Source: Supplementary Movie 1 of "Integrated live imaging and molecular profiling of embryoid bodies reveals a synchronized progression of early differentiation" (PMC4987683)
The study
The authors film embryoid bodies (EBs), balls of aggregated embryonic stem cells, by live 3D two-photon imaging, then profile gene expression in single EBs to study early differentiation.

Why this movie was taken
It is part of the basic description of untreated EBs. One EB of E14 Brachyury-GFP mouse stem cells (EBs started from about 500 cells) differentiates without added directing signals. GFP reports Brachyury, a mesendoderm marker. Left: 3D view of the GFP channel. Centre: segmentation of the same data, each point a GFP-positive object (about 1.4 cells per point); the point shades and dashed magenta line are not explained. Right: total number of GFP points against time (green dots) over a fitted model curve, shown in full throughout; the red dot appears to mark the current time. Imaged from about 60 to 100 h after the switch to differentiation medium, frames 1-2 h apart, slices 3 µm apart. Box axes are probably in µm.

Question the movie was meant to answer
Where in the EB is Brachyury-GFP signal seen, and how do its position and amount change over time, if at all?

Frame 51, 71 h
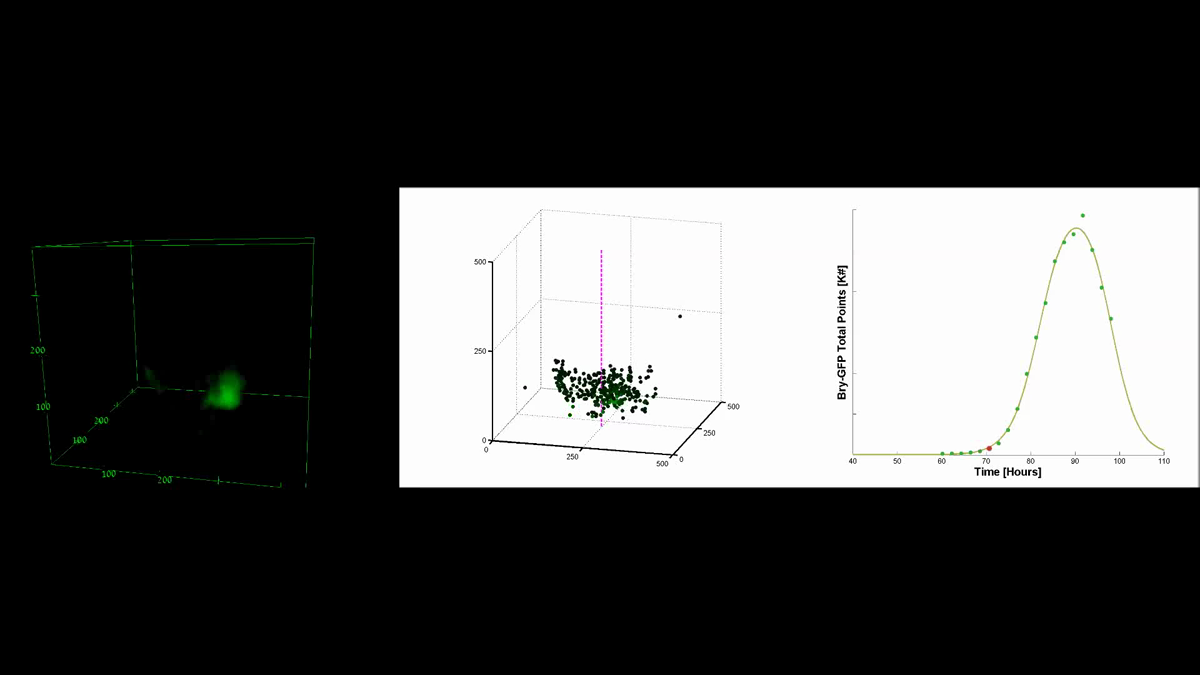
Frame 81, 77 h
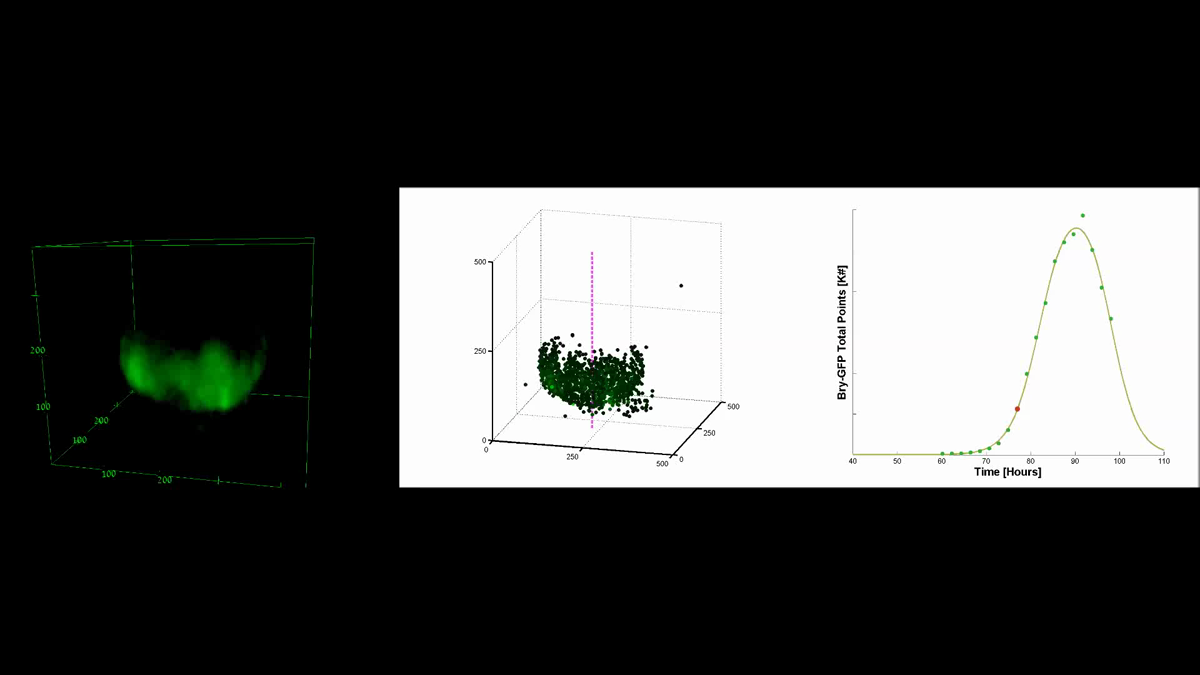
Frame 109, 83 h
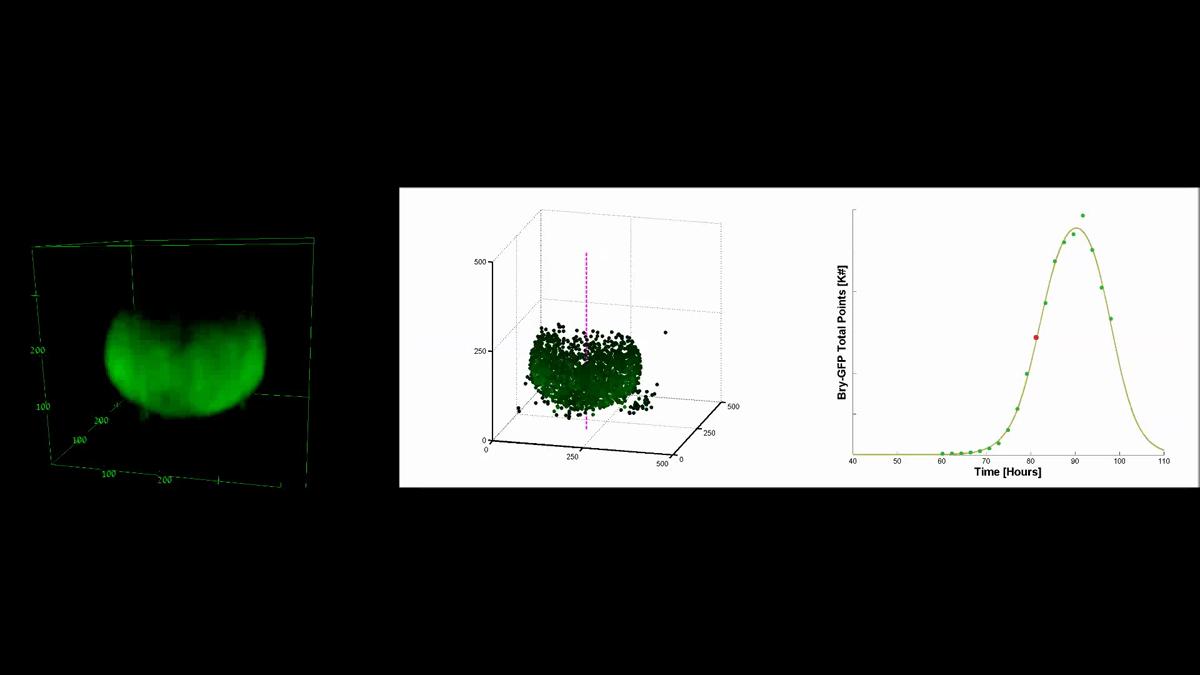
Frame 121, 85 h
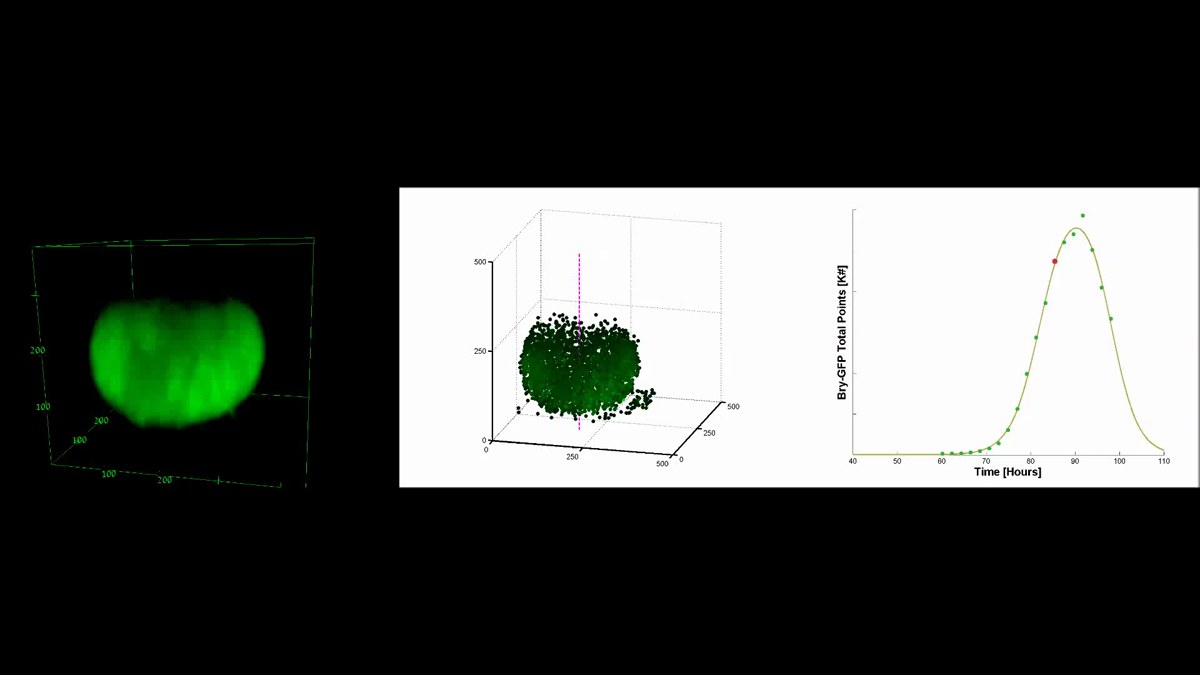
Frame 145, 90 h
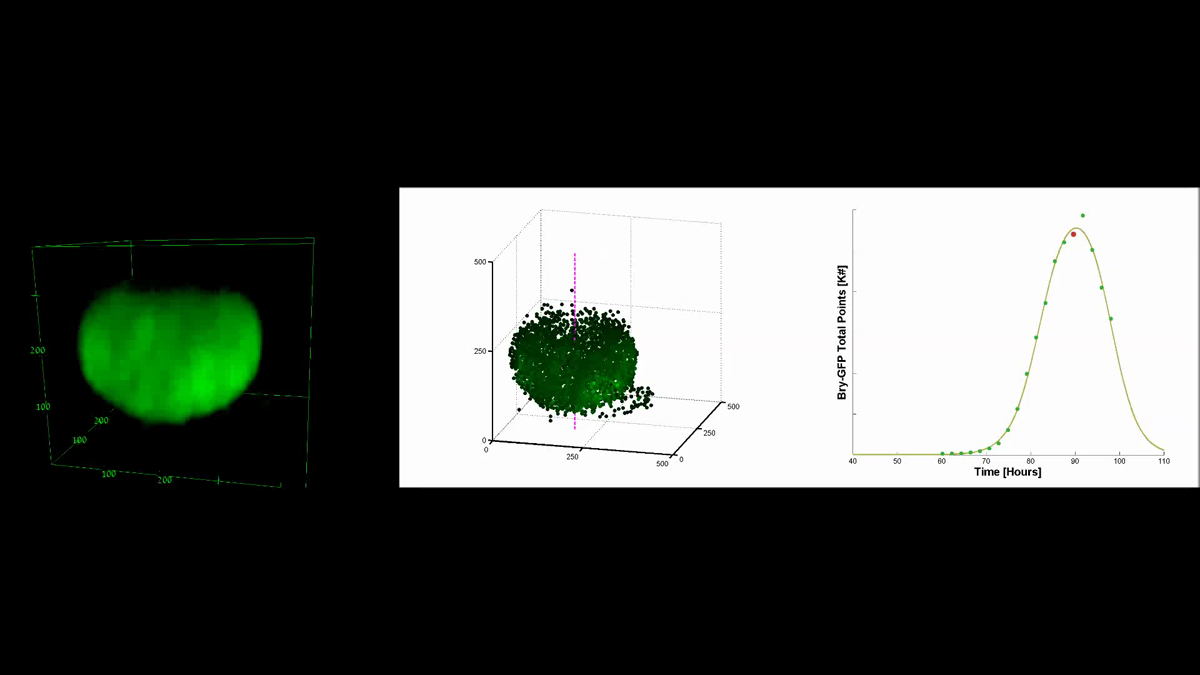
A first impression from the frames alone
First on, last off: Brachyury-GFP retreats in roughly the reverse order of its appearance. Seen: signal starts low near one flank, fills upward, and reaches the upper centre last (about 85-90 h). During the decline the upper flanks and upper centre lose most, while the base and the area near the first focus keep the strongest signal at 98 h. A travelling wave, or a fixed expression time per cell, would make the earliest cells fade first. Inference: all cells may follow one roughly shared pulse whose amplitude is highest near the first focus, so a fixed threshold is crossed early and left late there. 'Spread' would then be mostly a threshold effect on a standing gradient. Alternatives are longer expression in early cells, signal loss with depth that mimics a vertical gradient, or EB rotation.

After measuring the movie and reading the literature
Brachyury glow shrinks back towards where it began
In 3 of 3 stem-cell balls seen to fade, the Brachyury signal that started low stays brightest in or near its starting region, as the authors already report; one shared pulse differing only in strength does not explain it, while how far imaging from below shapes the pattern is untested.

Tests that could not be run come first: there is no constitutive label, no view from above and no cell tracking, so depth, movement and cause remain untested.

Brachyury-GFP marks cells entering mesendoderm. In this embryoid body it appears low and right of centre at about 66-69 h, is joined by a left patch at about 71 h, and fills upward until about 92 h. When it fades, the brightest signal lies near the first focus and along the base (132 and 100), while the upper flanks are nearly empty (16-20). Two details of the observation fail. The upper centre is not lost most: a central lobe is the tallest survivor at 98 h. And the fraction of each region's own peak that remains hardly follows order of appearance at matched height (-0.06).

The retreat is not new. The authors write that signal receded 'typically toward the direction of the original locus, which remained Bry-GFP positive for the longest time period', citing this movie and Fig. 1B. In Movie 2, 2 of 2 clearly declining EBs agree, making 3 of 3 in all; but in EB1 the order is inseparable from height (rho 0.97). A related broad-then-restricted Bra::GFP pattern is known in signal-treated aggregates (PMC4302915).

The reader proposed one shared pulse differing only in amplitude. It is the worst fit in 3 of 3 EBs, and half-rise times spread over 10.3, 7.5 and 6.8 h where it predicts none. A display cut-off does not produce the spread measured in movie 1. Amplitude is highest near early regions in movie 1, but at matched height not in EB1.

What replaces it is less certain. My first reading, staggered onset with synchronous shut-down, weakened under an equal-level test. The fall is clearly tighter than the rise in 2 of 3 EBs; in the main movie the difference includes zero. A simple outward delay fits about as well. The reporter also lags Brachyury mRNA (Fig. 3B), so late signal may be persisting GFP.

Depth is the main caution. The microscope is inverted, onset is low in 6 of 6 Movie 2 EBs, and the paper's control is an equatorial slice.

Verdict: seen, a real upward spread and a retreat already in the source paper; the amplitude-only explanation is not supported in the three EBs tested; the mechanism is open.

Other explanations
1. One shared pulse, amplitude only (the reader's idea), about 8%. It predicts equal normalised rise times. Simulation with a black-level cut-off reaches a half-rise SD of at most 2.6 h against 4.0 h measured in movie 1. For it: one separable component holds 94%, 90% and 91% of variance.
2. Depth loss as the main cause of the vertical pattern, about 20%. Inverted microscope, 354 um scan. The earliest area is below the EB centroid in 6 of 6 Movie 2 EBs; height-onset rho 0.86, 0.97, 0.81. Constant multiplicative loss would not shift half-rise times (inference), but loss changing with growth could.
3. A similar pulse with a delay moving outward, about 15%. Not excluded: a delay fits as well as a staggered rise. Against: in movie 1 the focus does not fade first, and half-rise barely predicts the 75% fall (0.22; 0.13 at matched height). The two results disagree because delay fits are dominated by the rise (inference).
4. Rotation, movement or reshaping, about 7%. Drift and growth are seen; rotation was not testable.
GFP persistence could shape the late decline under any of these: Fig. 3B reports a lag between Brachyury mRNA and reporter. Reporter retreat is therefore not proof of gene shut-off.

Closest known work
Nearest: PMC4987683 (source, opened): same EB and the same first-on, last-off statement. Left over: local rise and fall timing, and the test against an amplitude-only pulse.
PMC4302915 (opened): mouse ES aggregates in Activin/CHIR; Bra::GFP is transient across the whole aggregate, then restricted to one region by down-regulation elsewhere. Same broad-then-restricted end; differs in directed signals and no single starting locus.
PMC5702072 (opened): T/Bra localises to one end of gastruloids; differs in the CHIR pulse and a stable pole.
PMC11607688 and PMC6176930: found in searches, not opened.

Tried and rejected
Near-synchronous shut-down as a firm conclusion: narrowed after a check. The a check model comparison was unfair, since its timed models were given each pixel's measured half-rise; a check replaces it with one fitted timing parameter per block. The a check contrast of a 50% rise with a 75% fall used unequal levels and exaggerated the difference; a check uses equal levels (at 50% only 34% of movie 1 blocks had fallen, so 75% is used). Fixed-pixel maps gave rho -0.08, but drift moved the focus edge off the tissue. The magenta line was not used as a drift marker, as its meaning is unclear. Before about 77 h the EB outline is not visible, so early centre and width are extrapolated. Movie 2 was analysed in fixed pixels without drift correction. Projected point-cloud dots overlap and were not used. Movie 3's control total is contaminated by a first-frame difference, so only its late rise was used.

